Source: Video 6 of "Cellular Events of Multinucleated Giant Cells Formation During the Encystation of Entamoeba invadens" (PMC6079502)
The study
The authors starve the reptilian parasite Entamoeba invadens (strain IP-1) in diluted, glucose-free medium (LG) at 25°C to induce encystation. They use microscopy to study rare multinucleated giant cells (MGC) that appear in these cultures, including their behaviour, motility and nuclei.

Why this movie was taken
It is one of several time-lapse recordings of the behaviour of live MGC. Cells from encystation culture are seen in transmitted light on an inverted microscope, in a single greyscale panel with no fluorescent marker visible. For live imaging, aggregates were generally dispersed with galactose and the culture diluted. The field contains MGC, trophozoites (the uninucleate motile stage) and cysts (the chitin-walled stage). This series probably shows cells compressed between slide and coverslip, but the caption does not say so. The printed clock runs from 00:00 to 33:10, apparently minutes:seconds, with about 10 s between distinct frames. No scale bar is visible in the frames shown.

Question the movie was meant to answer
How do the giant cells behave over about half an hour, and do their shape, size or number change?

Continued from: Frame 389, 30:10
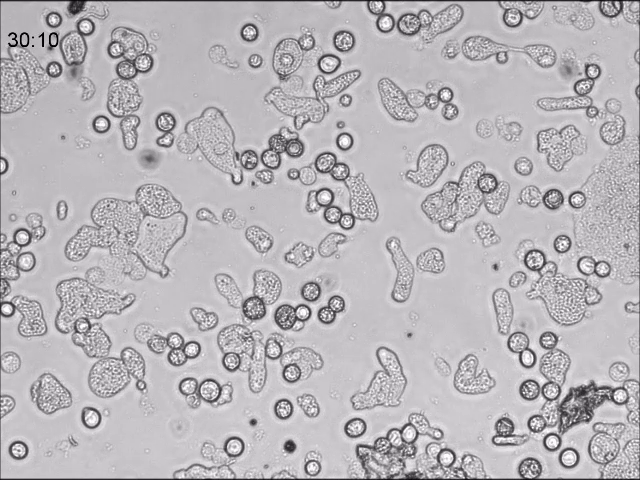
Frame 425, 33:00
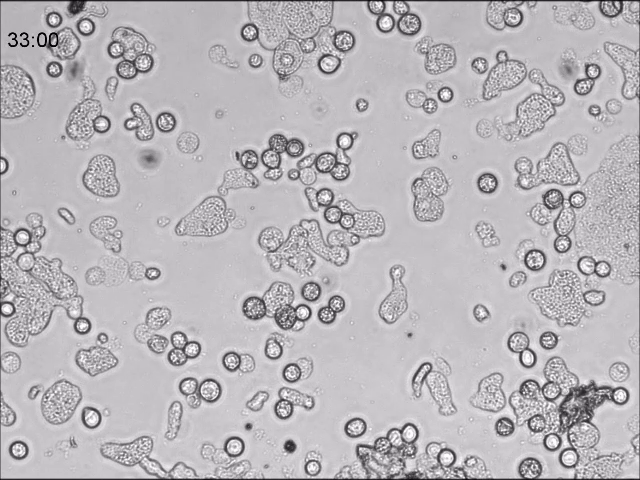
The giants are still crawling apart and breaking, and the upper-left group again proves to have been crowded rather than fused. The smooth flattened giant leaves by 30:50. A lobed body of the group stretches into a club on a narrow neck, which holds at 31:00 and has parted by about 31:30. The ragged remainder then separates into a small piece and a large oval giant, free by 32:10. That second separation could be traction or the end of an overlap.

The upper-right dumbbell's neck, intact at 30:10, was gone by 30:20, leaving a frayed bulb. The heart-shaped giant, now at the left edge, keeps its broken tail: the tip stays within a cyst diameter of one place until 32:20 while the bulk draws away, so the long arm is mostly a stretched, anchored tail. It then lets go and shrinks to a short bulb by 33:00, probably by cortical contraction. The upright elongated cell carries a bulb on an unbroken neck.

Over half an hour, the giants have repeatedly changed shape and shed smaller, motile bodies, while cysts kept their form. Cells crossing the field's edge, like the broad giant entering above, prevent a net count. One pair apparently merged; most other contacts came apart.

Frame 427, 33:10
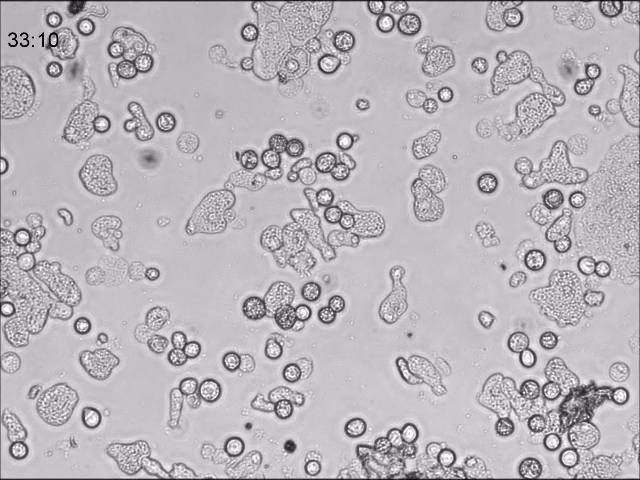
The giants are still fully motile as the recording ends, and even 10 s is enough for them to move large volumes of cytoplasm. The broad giant entering above pushes a granular lobe about two cyst diameters further, alongside a rounded cell whose outline persists, so this is contact rather than fusion. In the central group, an elongated amoeba reverses its taper: its bulky end narrows while the opposite end broadens, probably because contraction squeezes cytoplasm toward a new front. A slender amoeba swings against a neighbour and bends along its flank, still separately outlined.

The left-edge giant's bulb has flattened further into the mass, supporting retraction, while the body above it is now more clearly outlined. The upright cell's bulb and neck barely change, so that possible separation remains unresolved. The cysts hold their shape, consistent with rigid walls. Nothing in this interval demonstrates fusion or a completed break.

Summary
Starved *Entamoeba invadens* giants remain soft, crawling amoebae beside cysts that hold their shape and mostly stay put. Their cortex probably contracts through actomyosin, driving granular cytoplasm into broad lobes. When one part advances while another stays anchored, the cell stretches into a dumbbell, and its neck either breaks or is drawn back. The upper giant broke into at least three bodies by 02:50; a balloon-shaped arm came free by 06:20, the club by 11:10 and the upright dumbbell by 19:30. Two long-held necks parted at 28:40 and by 30:00. Many pieces rounded up and crawled on, implying resealed membranes. Contraction also reunited lobes: the upper giant emptied one lobe into another by 08:40, and the long pale giant reversed direction from 11:30 to 13:40. Packed giants often looked merged, then separated, as at 22:20–23:10. One merger looks real: a fragment and a freed arm, apart at 17:20, joined at 17:30 and formed one compact cell by 21:30.

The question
The movie answers this largely. Giants crawl, change shape continually and repeatedly break: compare the stretched giant at 00:00 with its pieces by 02:50, and follow the necks through 06:20, 11:10, 19:30 and 28:40. Each true break adds a body and makes its parent smaller. This fits the authors' caption, in which giants revert to trophozoites by continuous cytofission, but nuclear number and inheritance cannot be read here, so the products are not shown to be trophozoites. By 33:10 the central field holds fewer very large giants than at 00:00, yet cells crossing the edges and overlapping prevent a net count. Fusion is rarer: in 17:20–21:30 one body empties into another and the final area is about 90% of the two combined, but membranes are not resolved. A possible second case (06:10–06:40) began out of sight, and a third pair (18:40) was pulled apart by 21:50.

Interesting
1. Similar necks met different fates: one bulb was reabsorbed by 20:30 while a nearby neck broke by 19:50. The balance of traction, adhesion and contraction probably decides. I am confident of the outcomes, less so of the cause. Traction-force imaging with myosin inhibition, and varying adhesion or compression, would test it.

2. Several necks broke with another cell beside or across them: at 11:10–11:30, at 28:30–28:40 and at 29:30–30:00. In *E. invadens*, neighbouring "midwife" amoebae have been reported to cut the link between daughters (PMC6562445), and *E. histolytica* bridges rupture with or without a helper (PMC2659751). Help is plausible but unproven: other necks broke alone, and a club's stalk survived being overrun at 27:20–27:40. Compare break rates with and without crossings, and test for directed approach.

3. A pale, granular mass at the right edge kept nearly the same outline from 00:00 to 33:10 while giants around it moved. It may be a dead or lysed giant, or a very flattened, inactive one; I am unsure which. Viability, membrane and DNA dyes would distinguish these, and longer imaging would show whether living giants end this way.

